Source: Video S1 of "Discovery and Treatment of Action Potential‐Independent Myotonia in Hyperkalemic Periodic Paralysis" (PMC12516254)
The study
The authors use mice carrying the M1592V mutation in the muscle sodium channel Nav1.4, a model of hyperKPP. They study involuntary muscle contraction with force measurements, intracellular recordings and calcium imaging.

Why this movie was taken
It is part of the comparison of calcium in mutant and normal muscle. Two whole EDL (leg) muscles are pinned side by side outside the body and imaged together: hyperKPP at the top, wild type at the bottom (labelled). Both express the calcium sensor GCaMP6f in muscle (grey scale, brighter when calcium rises). Contraction is blocked with the drug BTS. Imaging is at 35°C with a 5× objective, around perfusion with 7 mM potassium (normal solution 3.5 mM). The methods give 30 frames/s for continuous recording; the playback speed, moment of solution change and scale are not given, and no clock is printed.

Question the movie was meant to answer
Does the calcium signal change in either muscle with raised potassium, and if so, where and with what time course?

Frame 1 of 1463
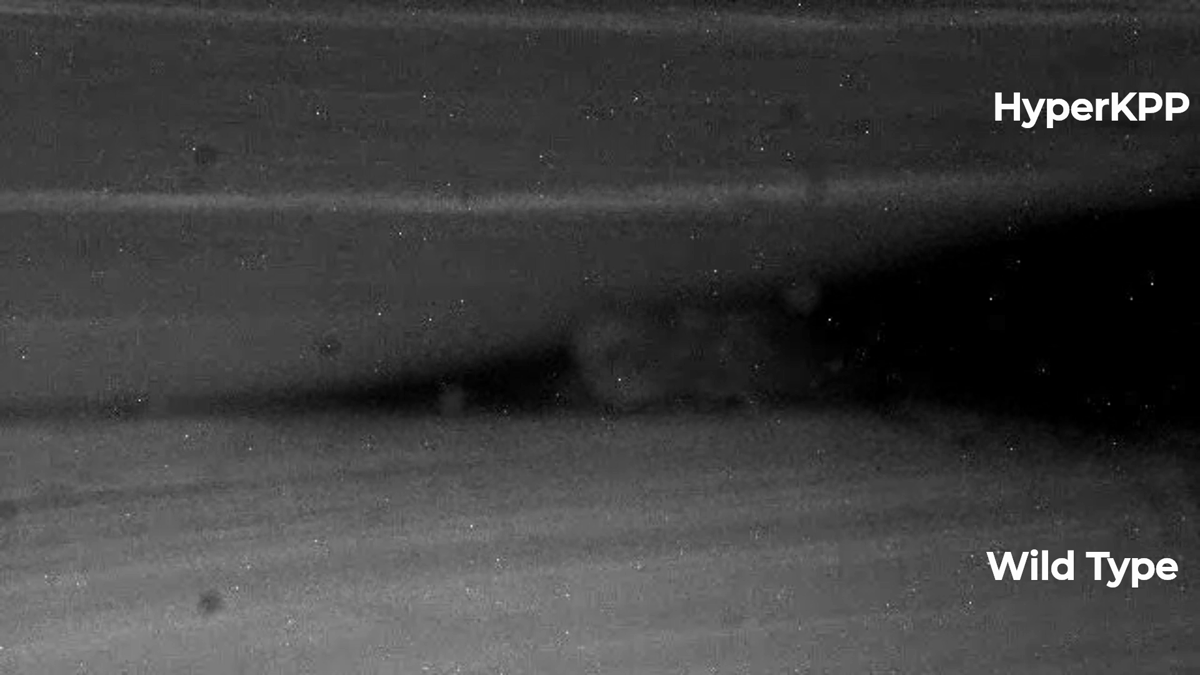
Two whole fast-twitch leg muscles lie side by side, each a bundle of long parallel fibres that are single, multinucleate cells. Normally, an action potential carried by Nav1.4 spreads along a fibre and into its T-tubules, where Cav1.1 opens RyR1 so that the sarcoplasmic reticulum releases calcium; SERCA then pumps it back. GCaMP6f reports that calcium in the cytosol, and because BTS blocks myosin, fibres can fire and release calcium without shortening.

Raised potassium depolarises any muscle fibre. In other work, M1592V channels inactivate incompletely, so a modest depolarisation can sustain sodium entry, driving repetitive firing (myotonia) or, if deeper, inexcitability. The experiment asks whether 7 mM potassium turns this into a calcium signal only in mutant fibres.

At this moment both muscles look largely quiet, with dim, fairly even signal along their fibres. Two narrow bands in the hyperKPP muscle, each running lengthwise, outshine their neighbours; these may be fibres with higher resting calcium or simply more sensor, or a surface edge, and one frame cannot tell. The wild-type muscle is somewhat brighter overall, but expression and focus also set GCaMP brightness, so each muscle should be judged against its own baseline. Whether high potassium has already arrived is unknown.

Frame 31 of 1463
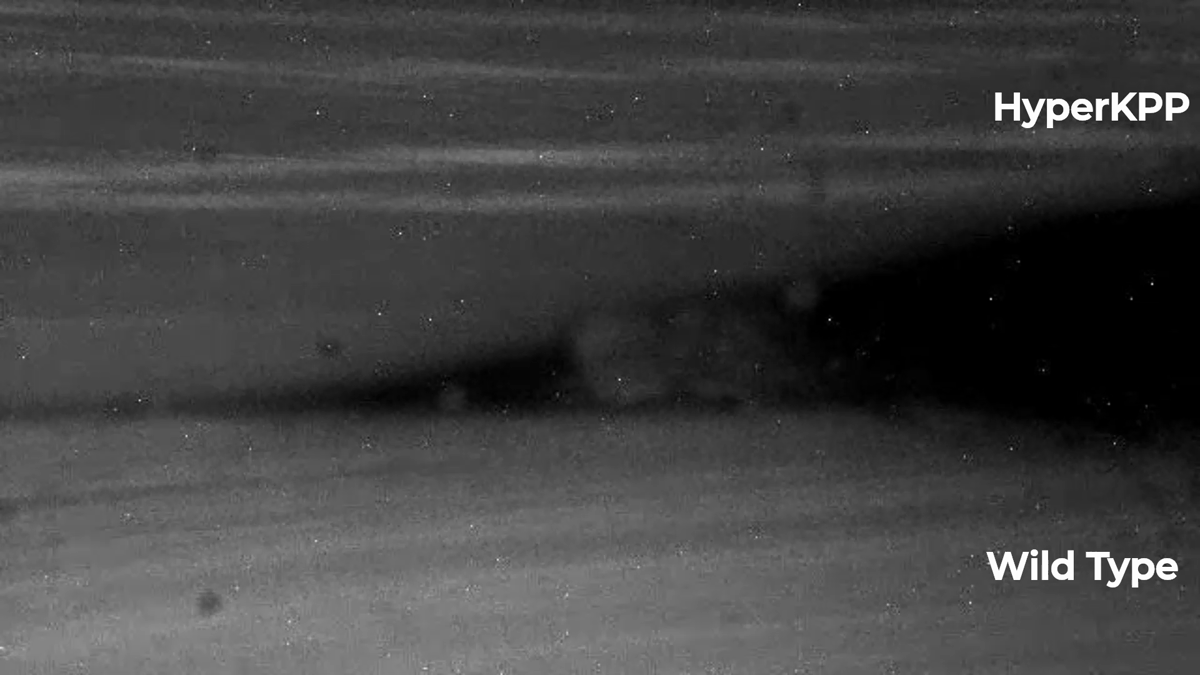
Individual hyperKPP fibres are now raising their cytosolic calcium one after another while the wild-type muscle stays at its own baseline. One fibre, or a small group, near the muscle's outer side brightens first, around frame 10; from about frame 22 a second set lights just beside the band already bright at the start, building over several frames. Dark neighbours lie between them, as expected of fibres that are electrically separate and reach threshold independently. The wild-type fibres keep their sharpness throughout, so refocusing does not explain the new bands.

A single action potential would cross the field within milliseconds and give a brief transient, which GCaMP6f can report in mouse EDL fibres [PMC8730720]. These signals instead rise and hold smoothly, without visible pulses. Either fast repetitive firing whose transients have fused, with release outpacing SERCA, or a sustained depolarization that keeps RyR1 open could do this, and calcium alone does not choose between them. Uneven brightness along the newest bands may be fibres dipping out of focus or local calcium differences.

The original bright band holds steady, and the new ones resemble it, making an already active fibre more plausible. Whether raised potassium triggered this, or it is spontaneous, remains open.

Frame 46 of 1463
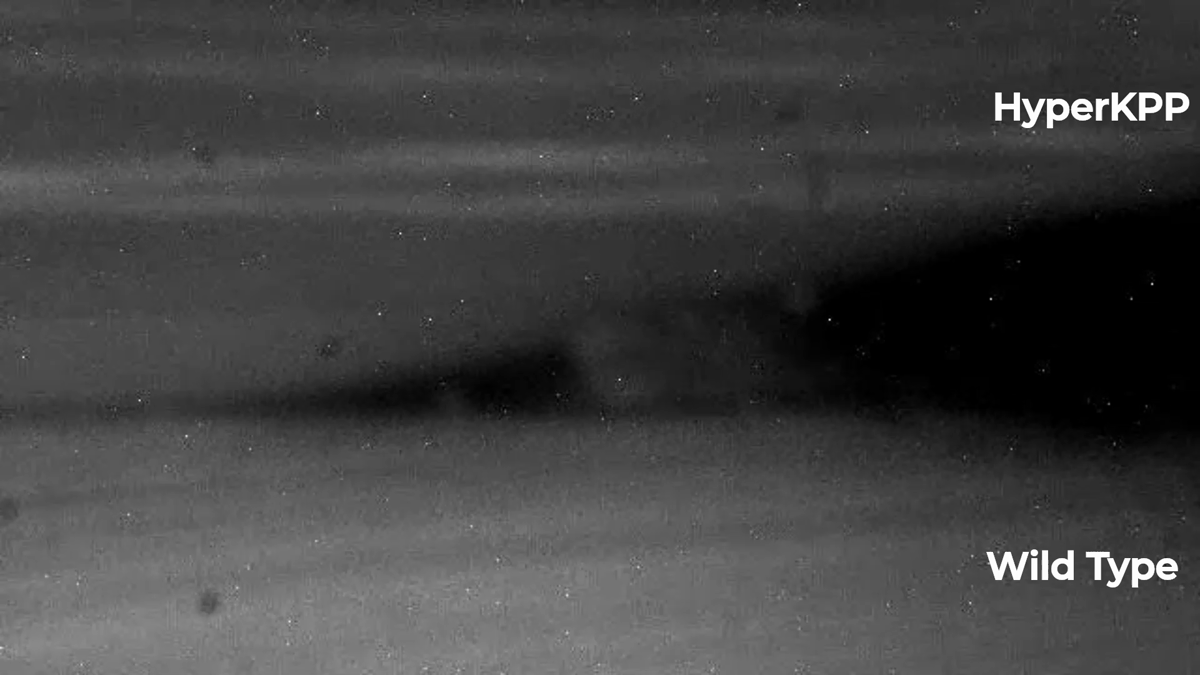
Neither muscle shows a convincing change in calcium over this interval. The bright hyperKPP bands fade and return twice, but the wild-type fibre pattern and the edges of both muscles blur and sharpen at the same moments. That points to the preparation drifting in and out of focus, perhaps as the perfusion level fluctuates, rather than to synchronized release and SERCA uptake. A twitch in one muscle would not explain it either, because both change together and BTS blocks force.

When focus returns, the same hyperKPP fibres reappear in the same places, slightly softer now, and no new fibres clearly join them.

The recruitment I described in my last note survives this test. Those fibres lit while the wild type stayed equally sharp, before the blurring began, and they are still bright after it, so their calcium has probably stayed raised. A brightness change during the blurred frames themselves should not be read as calcium; a real response has to outlast the focus swings and stand out against each muscle's sharp baseline.

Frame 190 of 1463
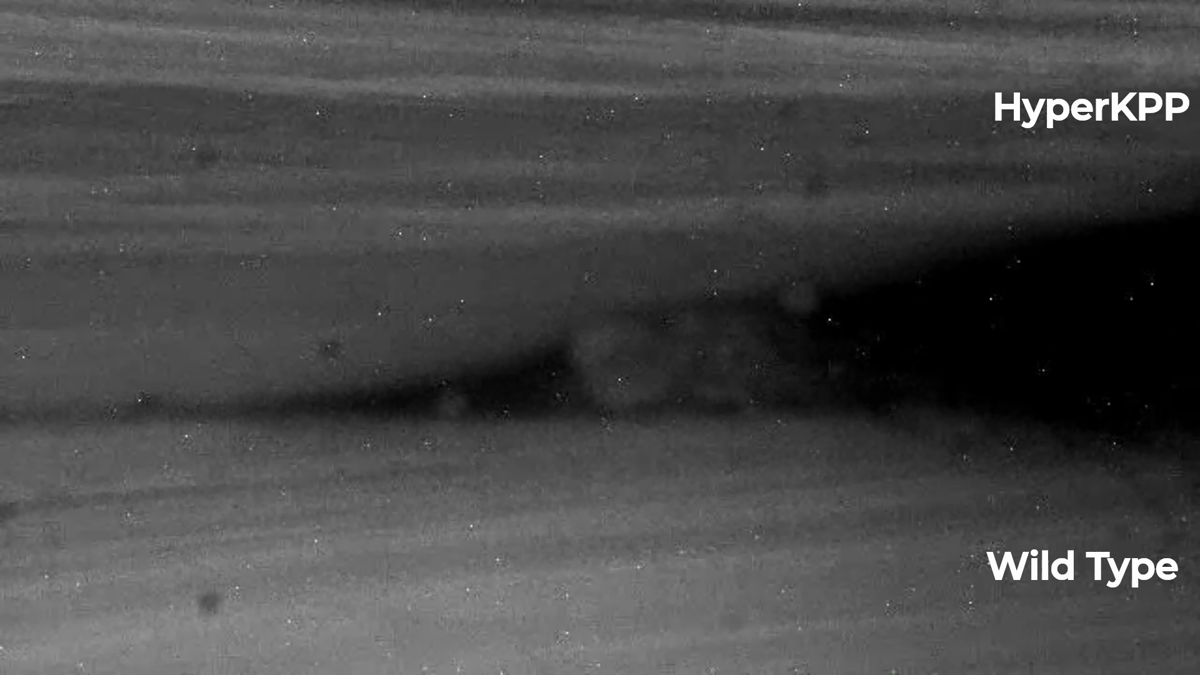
Calcium rises in a growing subset of hyperKPP fibres while the wild-type muscle stays near its baseline. Fibres along the outer side of the hyperKPP muscle, away from the wild type, switch on in separate quick steps, near frames 53, 88, 98 and 112, and merge into a wide bright zone that lasts to the end of the interval. Wild-type fibres are equally sharp after frame 60 but show no comparable gain, so refocusing explains this poorly.

Most of these fibres hold a smooth plateau, but from about frame 175 one outer fibre also begins to pulse, brightening and dimming within a few frames. Pulses are what separate action potentials, or short bursts, would give; a smooth plateau could be fused firing or sustained depolarization.

The two inner bands part ways. The one that lit second fades after about frame 120 and is almost gone by the end, while the one bright from the start persists. In the fading fibre release has probably slowed, letting SERCA catch up.

Late on, the hyperKPP fibres and free edge shift slightly toward the wild type while tissue between the muscles stays put. Residual force despite BTS is possible, as is passive rolling, which could also exchange the visible fibres. The potassium trigger remains unproven.

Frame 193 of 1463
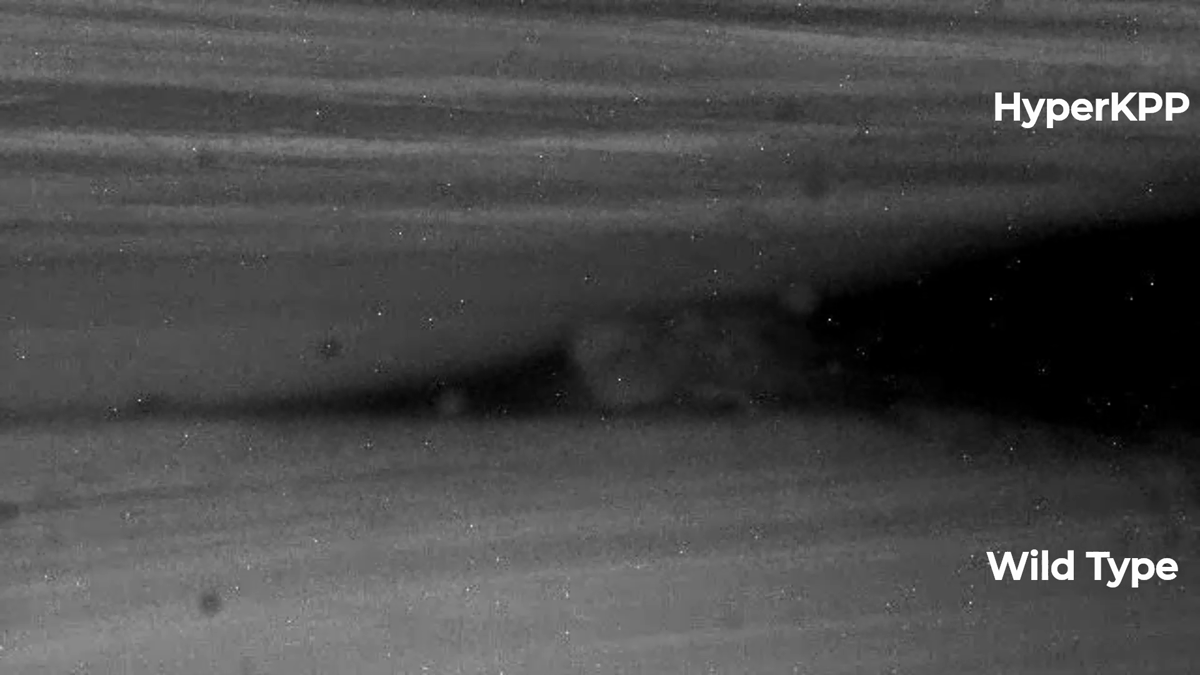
A previously dark hyperKPP fibre, or small bundle, has abruptly raised its cytosolic calcium. Within three frames it lights lengthwise across more than half the field, between the outer active zone and the dimmer inner band. The inner band, the muscle's free edge and the wild-type fibres hold their place and sharpness, so refocusing or rolling explains this poorly. It is the clearest evidence so far of recruitment fibre by fibre.

Such a near-simultaneous rise along a fibre fits an action potential, or a burst, spreading through the T-tubules and opening RyR1, rather than slow calcium diffusion. Its fading toward one end may be the fibre dipping out of focus or weaker release there.

Meanwhile only a thin stripe in the outer zone dims, slightly, while the rest of that zone keeps its level. The stripe belongs to the fibre that has just begun to pulse, so it is probably between two pulses, with SERCA clearing calcium until the next release. Wild-type fibres remain at baseline, but the trigger is still unknown.

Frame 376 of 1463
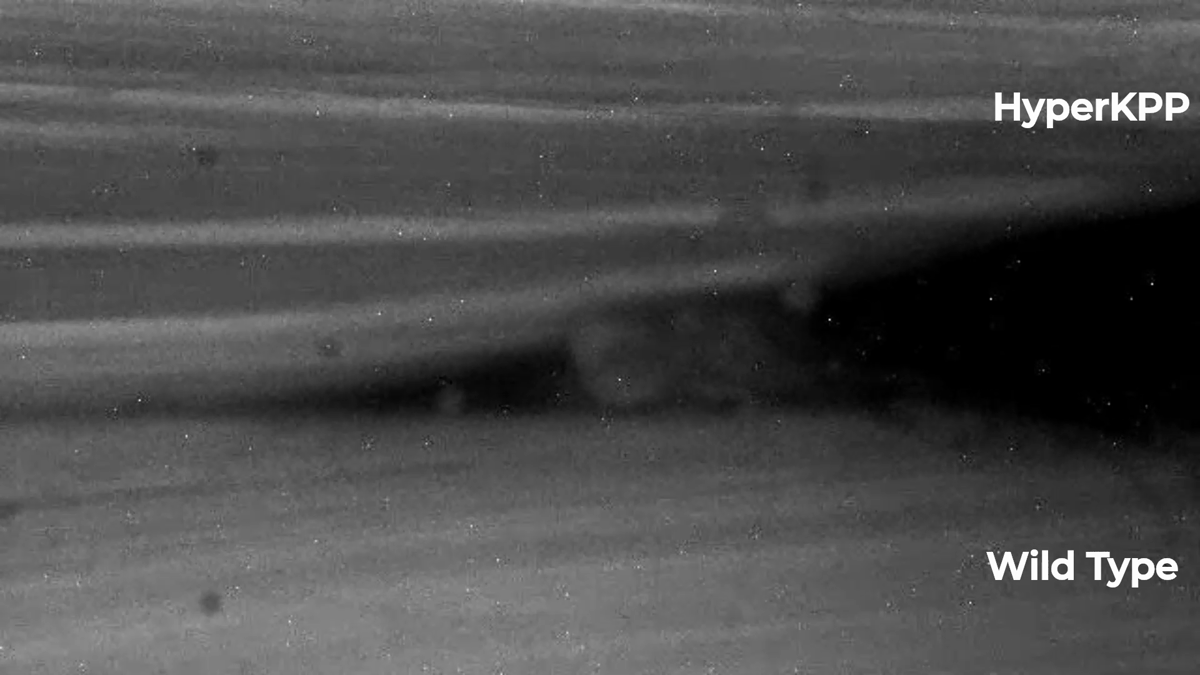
The hyperKPP muscle now shows two kinds of calcium signal side by side: some fibres hold smooth plateaus while others pulse. A fibre just inside the faint inner band switches on early and holds high calcium for the rest of the interval. In the outer zone one fibre pulses from the start, and from about frame 240 a neighbour joins it, swinging between the same low and high levels again and again. From about frame 250 the territory along the free edge facing the wild type pulses as a diffuse glow, probably a fibre below focus, and near frame 335 a sharper band appears there and flickers too.

Each pulse rises and is cleared within about three frames and repeats roughly every seven or eight, unless it is faster than these frames can follow. A single action potential gives a visible GCaMP6f transient in mouse EDL fibres [PMC8730720], so a pulse may be one action potential or a short burst, with SERCA clearing calcium between. Smooth plateaus could be faster, fused firing or a sustained depolarization.

Other fibres change state slowly. The bundle that lit in my last note stays active for over 100 frames until a neighbour lights, the old inner band switches off near frame 363, and the outer pulsing weakens. Neighbours do not pulse together, so each keeps its own rhythm. Wild-type fibres show no comparable rise, which fits a mutation-dependent response, although the solution change remains unmarked.

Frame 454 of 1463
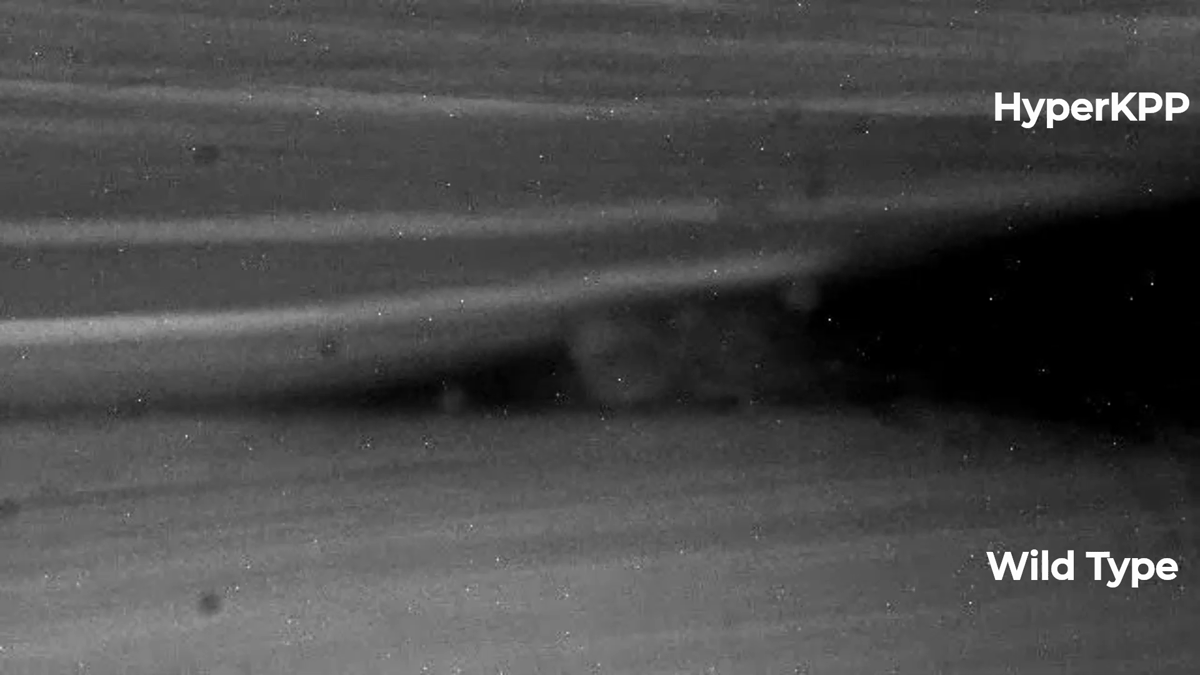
A hyperKPP fibre near the free edge is switching its calcium on and off rhythmically, while the next bright fibre farther in holds a smooth plateau that sinks only slowly. The edge fibre reaches about the same peak each time and falls back to about the same faint level between peaks, repeating ten or more times at roughly seven-frame spacing, unless it is faster than these frames can follow. Steady focus in its neighbour and the wild-type muscle rules out the earlier drift as the cause.

The constant peak fits a stereotyped event: one action potential, or a short burst, opens RyR1 along the fibre each time and SERCA clears the calcium before the next. If playback is in real time this would be about four events a second. Because the fibre keeps restarting, it is not in depolarization block, so repetitive myotonia-like firing is the most plausible reading here. Its neighbour's smooth plateau could instead be fused firing or a lasting depolarization without action potentials. Membrane voltage is not seen, however.

The two fibres differ despite sharing a bath, so local potassium or individual thresholds probably set each pattern. In the outer zone the pulsing fades out over the same interval. Wild-type fibres show no such switching.

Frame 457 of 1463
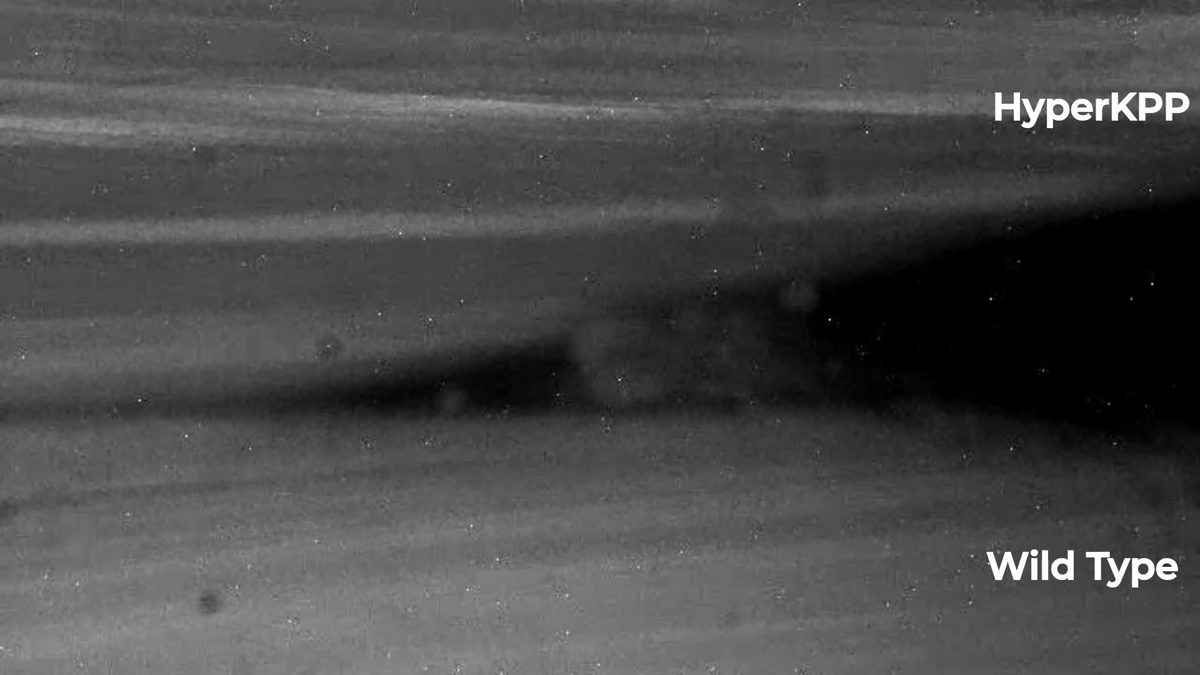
Two separate parts of the hyperKPP muscle change state in opposite directions. The fibre near the free edge falls from a peak back into the surrounding faint glow within two or three frames, as it has after each earlier pulse. A fibre or small bundle farther from the edge, beyond the steady plateau fibre, raises its calcium and the bands beside it brighten. The plateau fibre between them barely changes and the wild-type fibres stay at baseline, so neither a focus shift nor a muscle-wide change explains this.

The edge fibre's drop is seen along its whole visible length, so RyR1 release ended everywhere in the fibre almost together, letting SERCA and calcium buffers clear the cytosol; unknown playback speed prevents a true rate. As one trough in a regular series it needs no special ending such as depolarization block: the fibre is probably between action potentials or short bursts.

The near-coincidence with the outer rise is probably chance: skeletal fibres are not electrically coupled, and the intervening fibre did not respond. Nothing here dates potassium's arrival.

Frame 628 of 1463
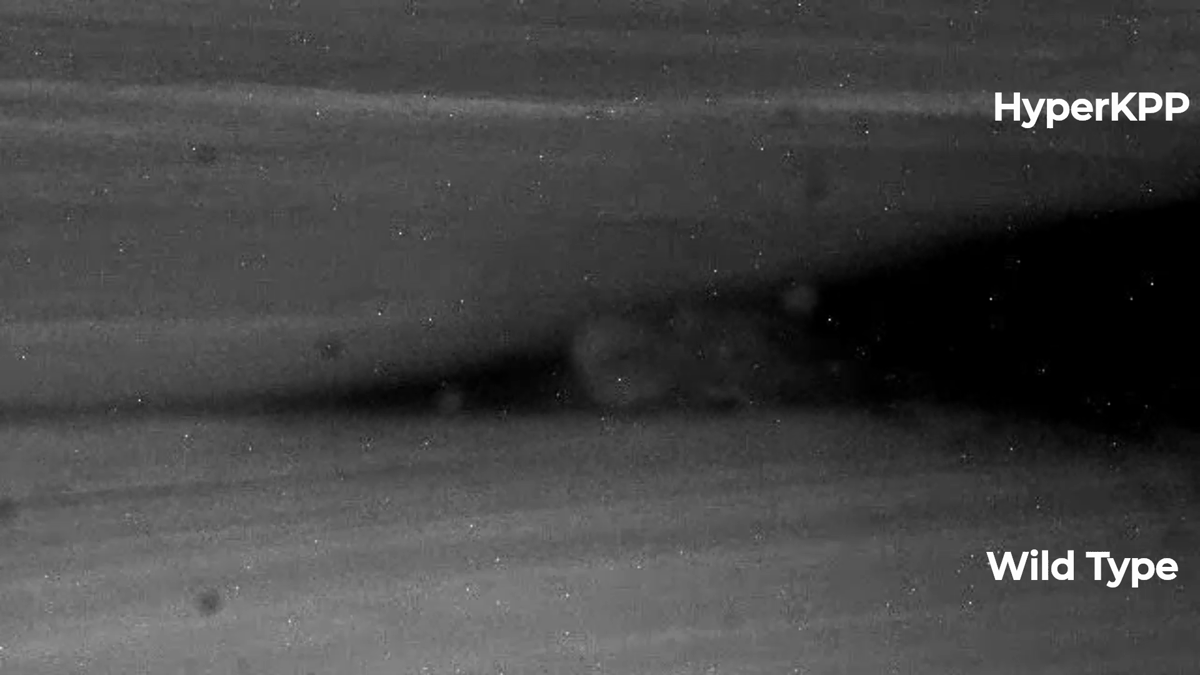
The hyperKPP muscle is quieting fibre by fibre. The fibre near the free edge goes on pulsing to the same peak until about frame 490, then stops within one cycle and does not pulse again in this interval; a diffuse neighbour beside it gives a last pulse a few frames later. Its peaks did not shrink beforehand, so the store probably still held calcium and it was the firing that ended. The outer bundle that had just lit decays slowly instead, over about 50 frames.

The long-plateau fibre holds its calcium much longer with a slow decline, then drops to the level of its dark neighbours over about 15 frames near frame 590. Wild-type fibres dip only slightly and stay sharp, so lost focus does not explain this. Such a late drop suggests that the fibre was actively driven until release stopped, after which SERCA cleared its calcium; gradual store depletion fits less well. A fibre can fall silent because it repolarizes or because deeper depolarization inactivates its Nav1.4 channels, as in the known passage from myotonia to paralysis, and calcium alone cannot separate these.

Quieting is incomplete. Near frame 540 a strip outside the plateau fibre, and near frame 575 the free-edge territory, each step up weakly and hold, and an outer stripe persists. Potassium's timing remains unknown.

